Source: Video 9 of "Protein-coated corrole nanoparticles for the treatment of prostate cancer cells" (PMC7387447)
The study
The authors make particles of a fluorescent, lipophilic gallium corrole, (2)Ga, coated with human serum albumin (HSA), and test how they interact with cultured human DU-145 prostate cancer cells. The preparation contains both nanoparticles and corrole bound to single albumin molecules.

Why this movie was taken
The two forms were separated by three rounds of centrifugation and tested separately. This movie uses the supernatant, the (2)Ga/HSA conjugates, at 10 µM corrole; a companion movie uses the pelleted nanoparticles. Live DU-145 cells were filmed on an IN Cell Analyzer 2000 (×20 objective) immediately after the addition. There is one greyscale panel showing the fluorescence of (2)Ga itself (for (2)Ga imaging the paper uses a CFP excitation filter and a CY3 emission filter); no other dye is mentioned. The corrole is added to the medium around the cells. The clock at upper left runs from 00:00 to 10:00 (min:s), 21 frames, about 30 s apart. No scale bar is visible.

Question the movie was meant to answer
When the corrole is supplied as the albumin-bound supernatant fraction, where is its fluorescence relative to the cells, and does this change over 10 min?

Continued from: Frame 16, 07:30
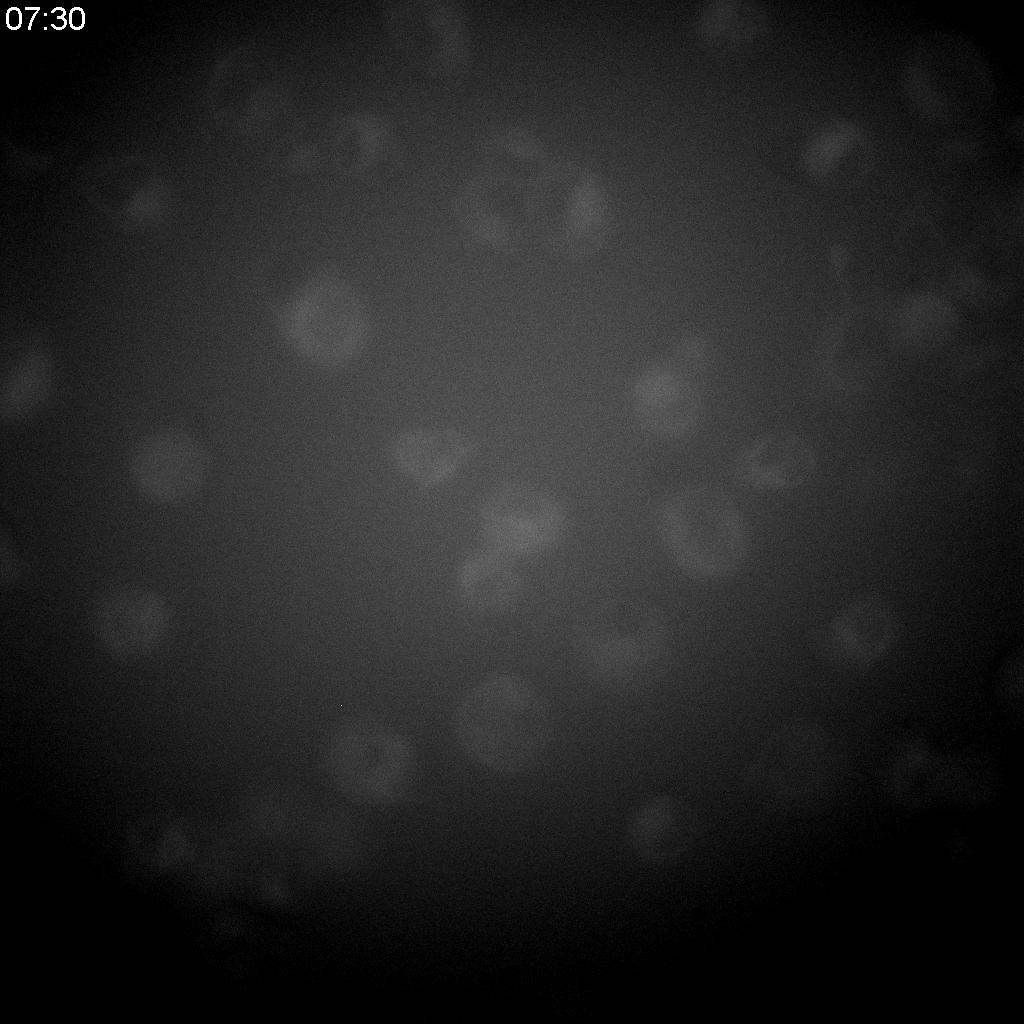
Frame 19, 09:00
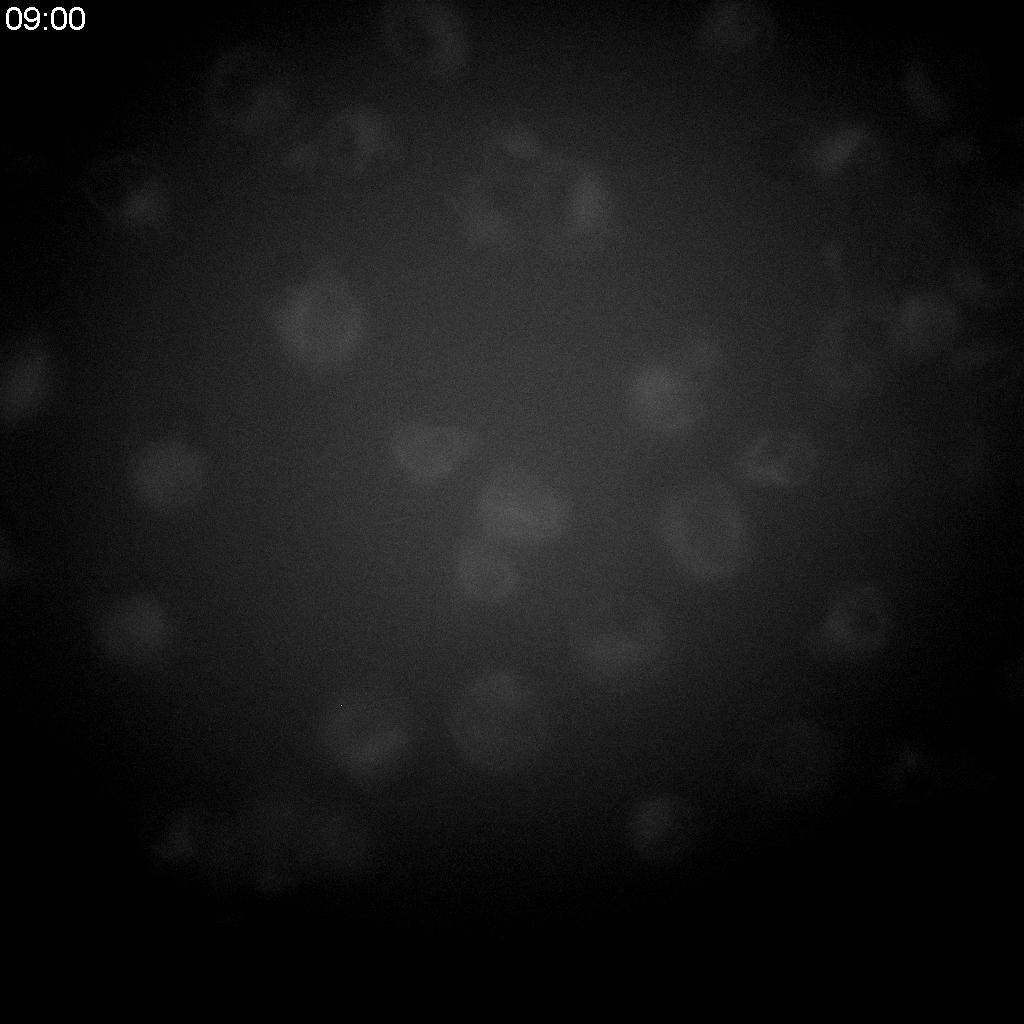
The DU-145 cells retain their corrole, with little sign of further net uptake. The medium fades again by about a tenth, while the extra light of the cells over it hardly changes, so their contrast with the fluid holds or edges up. The two left-flank cells remain nearly even discs and show this best; the large round cell left of the upper cluster changes little. A uniform fall in exposure or bleaching would have dimmed that excess as well, so either cell-held corrole fades less than corrole in the medium, or slow uptake offsets the fading. Exchange between cell membranes and the albumin-bound pool may be nearing balance, but these readings cannot establish it.

The large cell right of the central pair keeps a faint band around its dim interior. The ring-shaped cell near the lower edge, which I cited at 06:00 as having a lasting dim compartment, now shows mainly a bright lower side. It has also shifted by about a third of its diameter while its neighbour stayed put, so rolling or defocus is likelier than corrole entering its nucleus.

The lobe on the cell above and right of the pair still sits on the same side. At this resolution it could be a bleb or a small neighbour.

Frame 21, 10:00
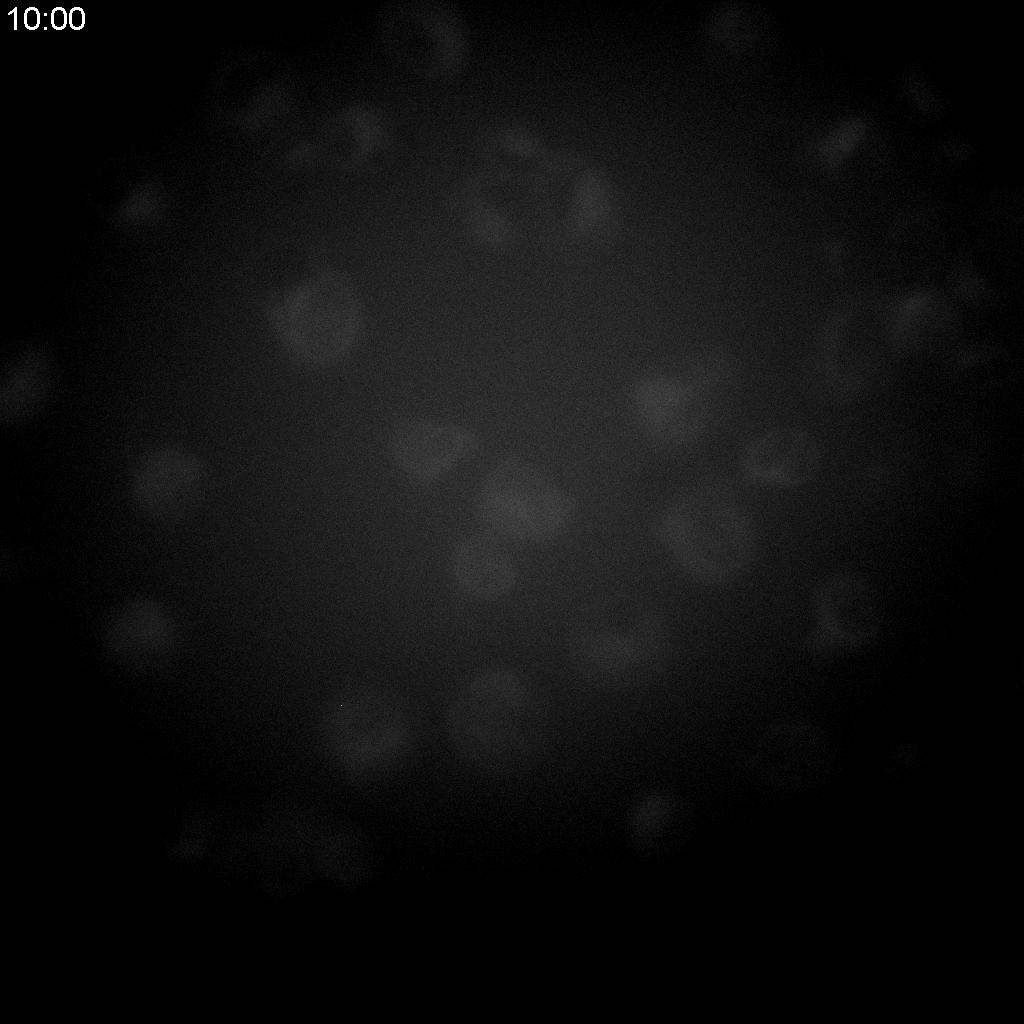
The DU-145 cells end the 10 minutes still holding corrole, with no clear net gain since 09:00. Cells and medium now fade in proportion, and the cells stay modestly brighter than the fluid beside them, by roughly a tenth. A right-flank cell now shows a clearer band around a dim interior, and the large cell right of the central pair keeps its own, which fits corrole held in cytoplasmic membranes around a less labelled nucleus. In the same cell line given (2)Ga particles for 24 h, the corrole lay mainly in the endoplasmic reticulum and lysosomes (PMC6381154). The small body beside the cell above and right of the pair has blurred into a broad, faint extension; it may be a bleb or a defocused neighbour.

Over the movie, corrole went from mostly outside, to the surface, to probably inside, while much remained in the medium. Albumin binding therefore does not prevent transfer; whether it slows transfer would need free corrole for comparison. The diffuse filling favours membrane partition, but only corrole is visible, so this movie cannot tell whether albumin entered with it.

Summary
The lipophilic gallium corrole can stay bound to albumin in the medium or move into DU-145 membranes, and over 10 minutes part of it probably reached the cells. At 00:00 it was mostly outside, with rounded cells appearing as silhouettes about 6% darker than the fluorescent medium. Bright rims at 00:30 and 01:30 suggest that corrole reached the plasma membrane first, while the silhouettes faded: by 01:30 most interiors lay near the level of the medium. At 01:00 saturation hid the central cells. By 03:00 the measured cells exceeded the adjacent medium by about 6%, and by 04:30 many had a labelled band around a dimmer area. Filling then slowed; lagging cells evened out by 06:00, and the contrast levelled off at about 9% from 07:30. The medium lost roughly a third of its light between 04:30 and 10:00, but the cells' excess over it hardly fell, so uniform bleaching or exposure drift is not the whole story: cells gained a little more, or the medium faded faster. Rapid, diffuse filling favours transfer from albumin into membranes, but endocytosis into unresolved vesicles remains possible. Albumin itself was never visible here.

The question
The movie answers largely. Relative to the cells, corrole fluorescence changes from mainly outside (00:00), to the cell edge (00:30, 01:30), to cells modestly brighter than the adjacent medium (from about 02:00, clear by 03:00). Much remains in the medium throughout. The evidence is the cell-to-medium contrast, because absolute cell brightness does not rise steadily. Faster bleaching of the medium could exaggerate the reversal, but cells brighter than medium must hold signal of their own, and autofluorescence is an unlikely source. Widefield blur, focus shifts and saturation at 01:00 prevent exact timing and firm separation of surface from interior.

The companion movie of pelleted particles at the same corrole dose shows the same order, dark silhouettes then filled cells, with most of the cells measured passing the medium by about 03:30 to 04:00 against about 01:30 to 02:00 here. With one field each, and field-wide brightness jumps in both, this shows only that the albumin-bound fraction delivers corrole and is not obviously slower. Bright particles drift through the pellet movie but are not seen in the medium here.

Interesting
Corrole may enter without its albumin. In the paper's paired movies of fluorescently labelled albumin particles, 66 of 77 corrole-bright cells still excluded the labelled albumin at 10 minutes; by 20 minutes most of the corrole-bright cells were albumin-bright too. That is a different preparation and dose, so confidence for the conjugates is moderate. The late albumin signal could be endocytosis or leaky membranes. Labelled-albumin supernatant with an impermeant viability dye, with and without cooling, would test this.

Several cells keep a dim, often off-centre area inside a labelled band (04:30 to 10:00). It is probably a nucleus poor in corrole-holding membrane, since (2)Ga gathers in the endoplasmic reticulum and lysosomes of these cells after 24 h (PMC6381154), though a vacuole is possible; moderate confidence. Confocal imaging with nuclear, ER and endosome dyes would test this.

Cells fill unequally: a small irregular cell at the right flank outshines the medium by 00:30 and small central cells by 01:30, while larger and clumped ones lag. Surface-to-volume ratio, membrane damage or focal depth could explain this; low to moderate confidence. Confocal stacks with a viability dye would relate filling to size and integrity.

Some smooth, round cells become irregular. By 07:30 the large cell left of the upper cluster has a small bulge, and the small cell left of the central pair is roughly triangular, and both shapes persist at 10:00. Attachment, blebbing, light-driven corrole damage or overlapping neighbours are possible; low confidence. Brightfield imaging with corrole-free and low-light controls, plus annexin V, would distinguish them.

